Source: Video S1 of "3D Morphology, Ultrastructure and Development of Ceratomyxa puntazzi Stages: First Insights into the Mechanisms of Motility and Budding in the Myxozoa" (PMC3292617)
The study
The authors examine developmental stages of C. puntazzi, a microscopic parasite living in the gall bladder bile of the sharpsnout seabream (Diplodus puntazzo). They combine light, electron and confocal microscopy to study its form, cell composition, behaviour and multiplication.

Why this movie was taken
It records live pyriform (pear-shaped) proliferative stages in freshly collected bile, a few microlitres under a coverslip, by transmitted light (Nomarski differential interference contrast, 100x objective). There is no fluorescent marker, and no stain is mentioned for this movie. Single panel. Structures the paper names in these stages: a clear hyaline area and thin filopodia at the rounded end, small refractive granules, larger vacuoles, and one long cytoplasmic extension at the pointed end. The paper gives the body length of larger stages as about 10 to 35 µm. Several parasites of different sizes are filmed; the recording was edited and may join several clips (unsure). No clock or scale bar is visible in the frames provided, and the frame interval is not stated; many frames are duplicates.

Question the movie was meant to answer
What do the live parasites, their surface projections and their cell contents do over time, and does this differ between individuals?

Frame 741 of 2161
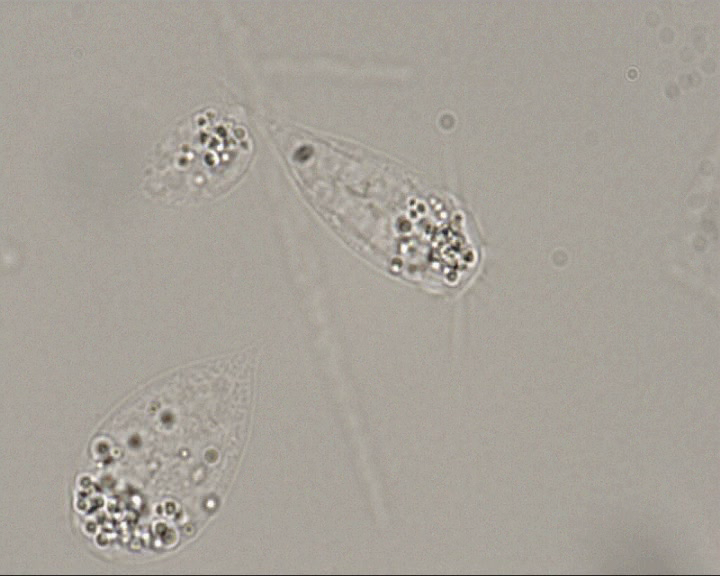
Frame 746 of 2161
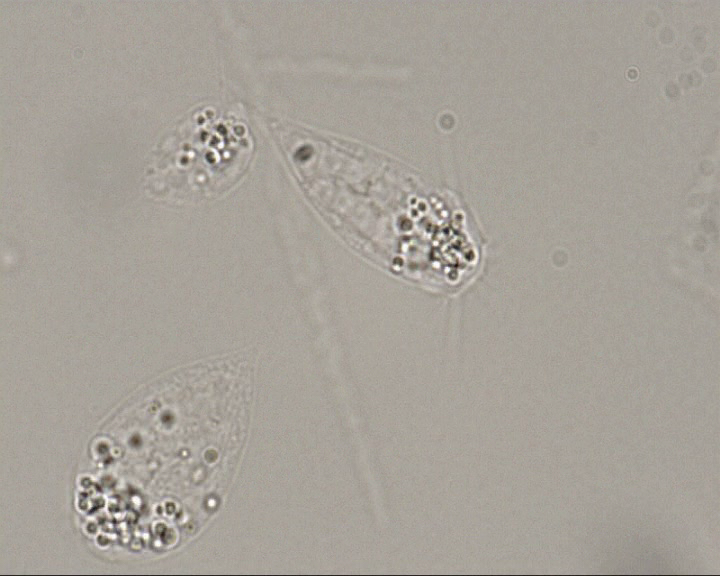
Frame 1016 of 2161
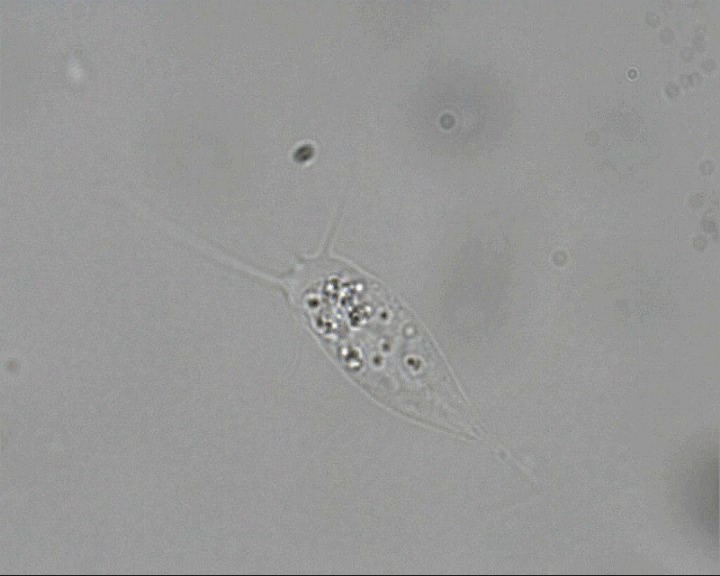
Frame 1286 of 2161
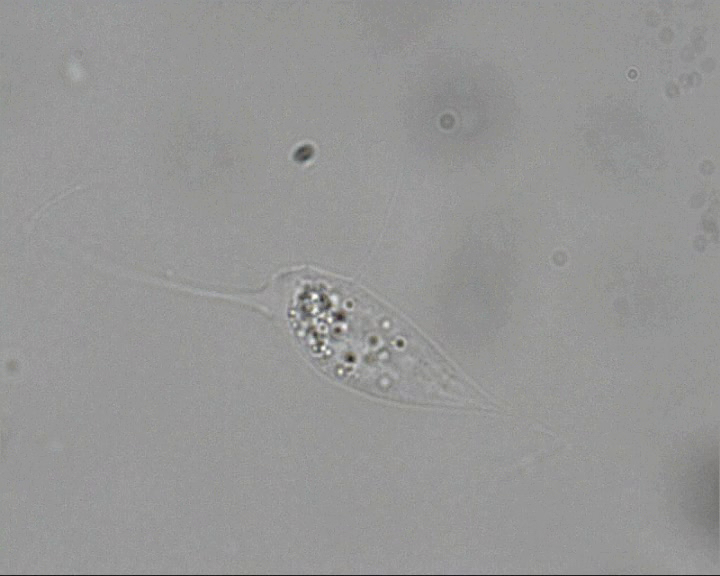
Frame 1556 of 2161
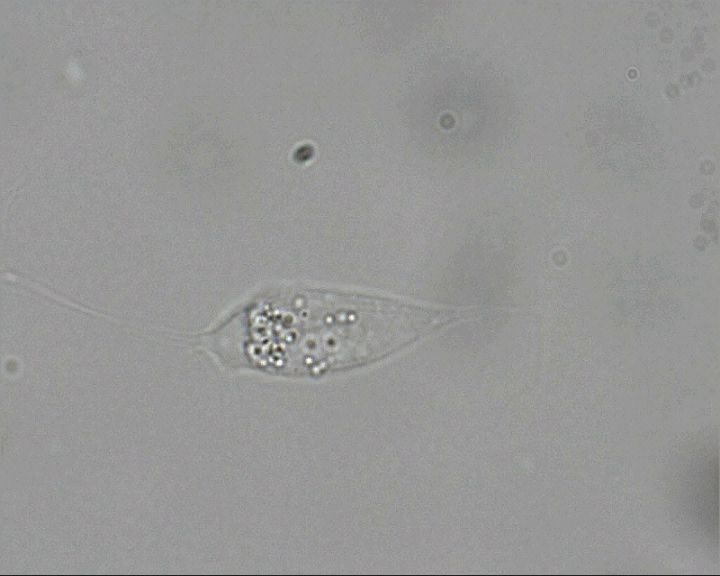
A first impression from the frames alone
The body turns beneath its longest filopodium, whose own direction changes much less. By eye on the contact sheets, the body heading (pointed end to rounded end) turns by about 70°. The straight part of the longest filopodium mostly stays within about 10-15° of one direction, with a larger temporary excursion near 1286. The filopodium starts on one side of the heading, is nearly in line around 1358, and lies on the other side by 1482-1667. This qualifies Note 6, which said it turns roughly with the body. It implies a hinge-like base, or a base that slides across the front while drag, crowding or contact holds the shaft's direction. The filopodium could act as a passive rudder or directional reference, but that is inference.

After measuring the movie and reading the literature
Parasite body turns beneath its longest filopodium
In one recorded turn of one fish parasite, the body swung by about 70 degrees while the longest thread at its front kept nearly the same direction; the cause is untested and it may be only a lopsided form of the known rowing of these threads.

The slim parasite in the second clip of Video S1 swims with its rounded end forward and carries one very long filopodium. The first reader saw the body turn beneath it. This is confirmed, for one filopodium in one turn of one parasite. Between frames 803 and 1667 the heading ranged over 71 degrees, while the shaft spanned 20 and lay within 10 degrees of its median in 94% of samples. The shaft began about 40 degrees left of the heading, crossed it at frame 1345 and ended about 25 degrees to the right. A free-angle refit agreed, and the same kind of fit follows filopodia that do rotate. A second basal strand appears after about 1449, but the effect is already clear by 1441.

What causes it cannot be tested here. There is no tracer in the fluid, no cortex marker, no 3D view and no severing experiment. The sliding-base part of the first reading is supported: the base moves from the left front corner to the front pole. The simple passive rudder is not: a freely hinged straight rod driven by the measured base path should have swung the other way, and all nine variants, with still or co-moving fluid, fail by at least 34 degrees at frame 1345. A fixed tip anchor is unlikely because the bead near the tip moves with the animal; sliding contact remains possible.

A broader idea, that filopodia counter-rotate against the turning body, did not hold. Three of three filopodia followed in clip 2 did so relative to the heading, though one track may contain a swap and much of the upper one's shift is simply the body's own turn. In clip 1, none of two did: they swept 57 and 36 degrees in the same sense as that parasite's turn. This fits the front-to-rear rowing the paper draws in Figure 2.

The best reading, at about 50%, is therefore modest: the protrusive front was repositioned while the body turned, as a one-sided variant of the known sweep. Whether the filopodia drive the turn is untested.

The source paper describes rowing but, in what was read, no turning and no filopodium angles. The nearest precedent is melanoma cells, where one-sided filopodia move opposite to the turn; swimming Dictyostelium projections stay still as the cell passes. Videos S2, S3 and S4 offered no comparable turn. The observation is real, a single new case of a known kind.

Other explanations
1. Free passive hinge with drag ('passive rudder'), about 8%. Straight-rod, zero-torque model driven by the measured base path, rod 150-250 px: still fluid predicts 10 to 29 deg at 1345 against 71 measured; fluid half co-moving 17 to 33; fully co-moving with the centroid 25 to 37. All 9 variants fail. Other flows and shaft curvature untested.
2. Distal contact, crowding or sliding on glass, about 15%. For: sharp kink and bead near the tip, about 1301-1505. Against: bead moves with the animal from about (40,240) at 1361 to (10,273) at 1545, so not a fixed anchor. Sliding contact cannot be tested.
3. Shaft actively held, or body aligning with its dominant filopodium, about 17%. For: they come into line at 1345. Against: heading overshoots by about 25 deg.
4. Filopodium swap or out-of-plane roll, about 10%. Against swap: none seen in sampled frames before 1449. Roll about the long axis could carry a base across the front in projection and cannot be tested in 2D.

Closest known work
Nearest: PMC2910478 (opened, passages), migrating B16F1 melanoma cells: lateral filopodia moving to one side go with a turn the opposite way. Same: opposite senses, as in clip 2. Differs: adherent cell; filopodium moves along a lamellipodium; clip 1 here does not follow that sign.
PMC3770602 (opened, passages): Dictyostelium lateral projections stay put relative to medium or substratum while the cell advances. Same: protrusion still as body moves past. Differs: position, not angle; no turn.
PMC3212573 (opened, passages): swimming Dictyostelium side bumps travel to the rear.
PMC8960877 (opened, passages): filopodia rotate and sweep about their base; no whole-cell turn.
PMC6843538 (opened, passages): Ceratonova shasta filopodia and crawling; no such turn found in those passages.
PMC3292617 (opened): source paper, forward-to-rear rowing.
Left as new: one measured instance in a suspended myxozoan of a dominant filopodium holding lab direction through a 70-deg turn and ending at the front pole.

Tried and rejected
Shaft turning with the body: rejected. Splice or image shift: no sign. Passive hinge in still, half or fully co-moving fluid: 9 of 9 variants fail. Fixed tip anchor: bead moves. General counter-rotation of filopodia and body: fails in clip 1, 0 of 2. Turn stopping when left-flank filopodia appear (about 1473): heading kept rising to about 1600. Saturated sheets not used. First tracking run returned nothing; a check was truncated and its missing parts rerun in a check.

